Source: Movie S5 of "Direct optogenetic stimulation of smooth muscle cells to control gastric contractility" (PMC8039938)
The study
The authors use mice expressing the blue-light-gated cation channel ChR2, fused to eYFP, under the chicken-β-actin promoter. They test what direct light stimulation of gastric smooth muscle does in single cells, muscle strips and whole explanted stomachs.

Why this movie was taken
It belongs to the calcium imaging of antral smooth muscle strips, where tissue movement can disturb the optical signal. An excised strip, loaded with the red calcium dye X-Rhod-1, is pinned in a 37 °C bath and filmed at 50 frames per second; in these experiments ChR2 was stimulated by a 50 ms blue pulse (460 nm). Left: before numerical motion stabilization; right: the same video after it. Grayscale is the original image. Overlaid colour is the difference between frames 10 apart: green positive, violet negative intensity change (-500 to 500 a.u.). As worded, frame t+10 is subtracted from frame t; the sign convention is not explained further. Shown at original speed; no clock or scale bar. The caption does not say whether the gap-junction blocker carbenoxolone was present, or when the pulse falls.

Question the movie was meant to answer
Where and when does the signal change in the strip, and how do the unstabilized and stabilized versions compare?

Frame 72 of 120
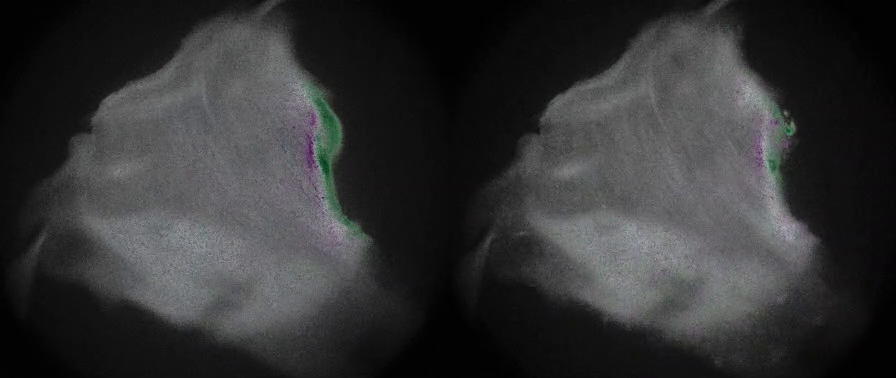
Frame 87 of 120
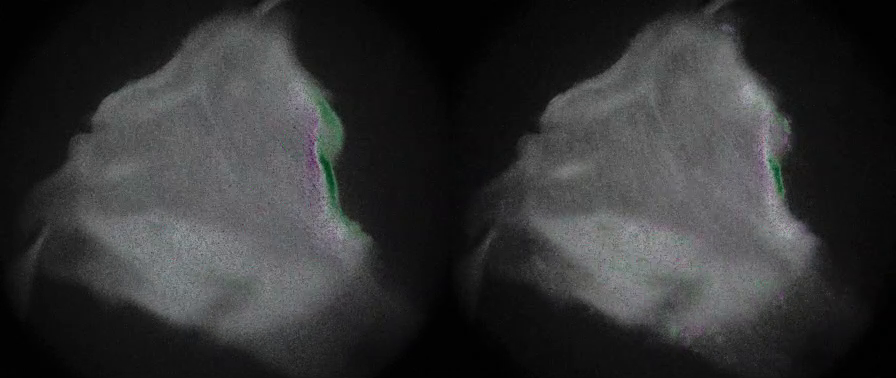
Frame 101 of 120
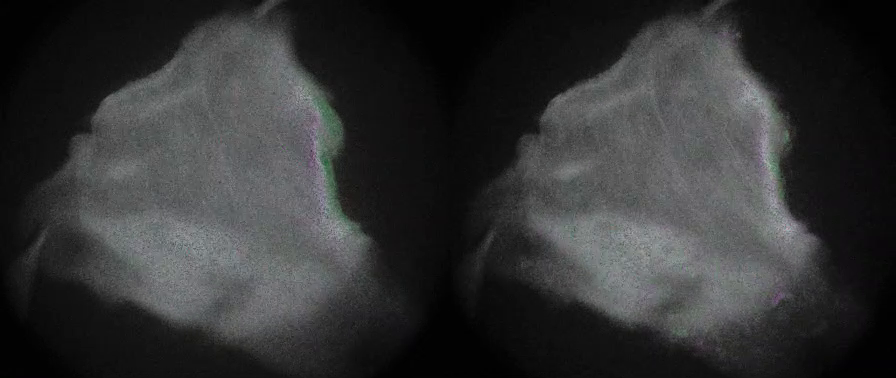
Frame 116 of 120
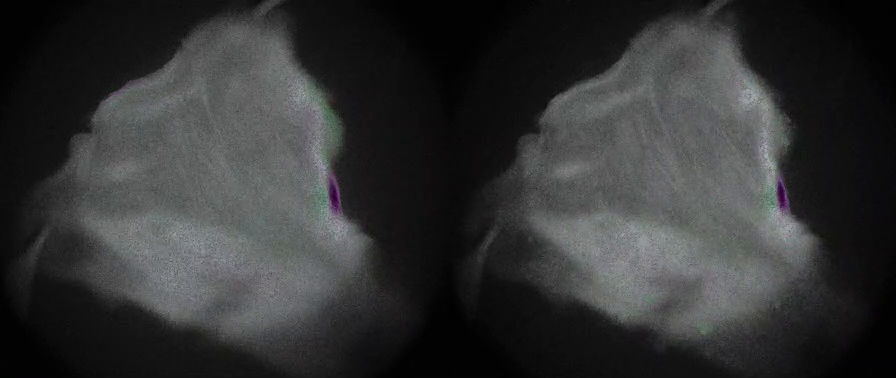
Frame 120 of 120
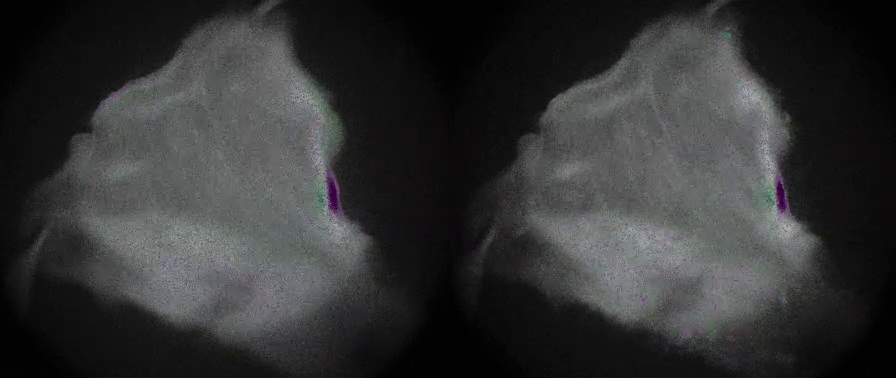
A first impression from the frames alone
Inner wall brightens diffusely before the second contraction moves the edge. Seen: the faint overall tint of the inner wall shifts from dimming to brightening between about frames 101 and 109. No sliding-bundle streaks are present then, and the lower margin shows clear inward movement only around frame 113. The tint is present in both versions, with no travelling front, and the already bright tissue changes little. Known: calcium rises before smooth muscle force. Inference: this is the one point where the signal and the movement separate in time, so it is the best X-Rhod-1 calcium candidate in the movie. In the first stroke brightening and movement rise together. A near-simultaneous rise across the wall would fit fast electrical coupling or field-wide light activation. The signal is weak, so thickness, focus or light crosstalk remain possible.

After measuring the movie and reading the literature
Wall stops dimming before the edge pulls in
In one stomach muscle strip, about four seconds after a single light flash, the wall stops dimming and parts of it brighten very slightly, around 0.15 seconds before the lower edge reverses, but whether this is calcium or just the tissue bunching up cannot be settled here.

What cannot be tested comes first: there is one event, in one strip, with no calcium-insensitive dye, no contraction block and no raw stack. The one mechanical test I could run came out partly against calcium.

A flash of blue light makes this strip brighten and contract, then slowly dim and relax. The first reader saw the wall brighten again before the edge's second pull. In the overlay the wall's tint does change from dimming to brightening between frames 92-98 and 106-117, and the lower edge changes sign around frames 107-110. The bright tissue shifts as well, though less as a fraction.

Movie S2 shows the same recording without the difference overlay: the match is r=0.993 at about 40 ms per frame. The movie is therefore pre-carbenoxolone and, by the Methods, starts at the flash. The dimming ends sharply at 4.06 s in both panels. It bends in 45 of 46 wall tiles and in 9 of 17 bright control tiles. A true net rise is much weaker: 29 of 46 wall tiles, with a median of 0.038%, the same as in the controls. The lower wall rises most, 0.12%, and the wall next to the edge does not rise.

Measured the same way, low-wall brightness turns at 4.22 s (4.14-4.32) and the lower edge in the original panel at 4.38 s (4.34-4.42). That order is real there, but it is not resolved in mid wall, is absent near the edge, and overlaps when the stabilized panel's edge is used. Both slow down within about 0.1 s of each other by hinge fit.

A second light pulse is unlikely, since the protocol has one. A spontaneous calcium rise fits: Figure 5C has a late upturn in one of two pre-carbenoxolone traces and clearly in neither post-carbenoxolone trace, and carbenoxolone removed spontaneous contractions. Yet tissue bunching also fits. In the first stroke, brightness follows area loss in the lower wall (r=-0.99), and that scaling predicts 0.073 +- 0.027% for the whole wall against 0.073% seen. The low wall is the exception, rising without measurable area change. Tile by tile, shrinkage does not predict the rise (rho=-0.12, p=0.43), although on a coarser grid it weakly did (rho=-0.29, p=0.03). I put calcium at about 50% and bunching at 35%.

The upturn is already plotted in Figure S1B, and Supplementary Figure 2 adds nothing on it. The nearest paper opened is the source itself. Only the timing at the lower edge is added, so interest is low. The remaining 10 s of the recordings, a reference dye or a contraction block would decide it.

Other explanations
1. Tissue bunching or thickening, about 35%. For: first-stroke brightness and area anticorrelate in low (r=-0.99), nearedge (-0.90) and bright2 (-0.98) regions; whole-wall late rise is fully predicted by that scaling. That scaling also absorbs any calcium in the first stroke, so it is an upper bound; simple incompressible tissue predicts 0.032%. Against: wall tiles not shrinking behave like those that are (11 of 18 versus 18 of 28 rise, medians 0.038% and 0.039%; late rise versus area rho=-0.12, p=0.43); near-edge prediction is wrong (-0.14% predicted, -0.03% seen); 11 of 18 alone is no better than chance. On the a check grid rho was -0.29, p=0.03, in favour of this rival.
2. Plain end of the decay to baseline, with no new event, plus slow field drift, about 10%. For: controls drift up by the same median. Against: sharp break, low-wall slope +0.0031/s (0.0024-0.0040).
3. Light crosstalk or second pulse, under 3%: one pulse at the start.
4. Warping, focus or codec, about 3%: same break in unstabilized panel.

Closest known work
Nearest: PMC8039938 (source; opened), same recording with the upturn plotted in S1B and a like upturn in 5C, uncommented. Left as new: only its timing against the lower edge and its match to area change in one event.
PMC12373395 (opened): chick gut organoid, rhythmic calcium with contractions, ICC peak 0.7 s before SMC; differs: no light, other organ, and carbenoxolone did not stop the rhythm.
PMC6224482 (opened): the cardiac motion-stabilization method; residual artefact remains and tracking does not remove illumination artefacts; differs: no gut data.
PMC7806270 and PMC11458798 (search openings only, not opened): spontaneous gut ICC pacing and embryonic gut calcium waves sensitive to gap-junction blockers.

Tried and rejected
My first lead of 0.3-0.4 s compared a hinge time with a visible reversal; with one estimator it is about 0.15-0.25 s at the original-panel lower edge. My first claim that non-shrinking tiles favour calcium (12 of 20) is withdrawn: that count is no better than chance. Claim of a wall-wide net rise narrowed to lower wall. S5 grayscale and S5 edge tracking rejected because the overlay contaminates them. Stabilized edge rows 330-390 jump and were not used. Travelling front: no left-right trend in S2 or S4; weak top-bottom trend in S2 only (rho=-0.36, p=0.04). Late rise versus light-evoked amplitude: rho=-0.23, p=0.09, undecided. A check was a failed script.

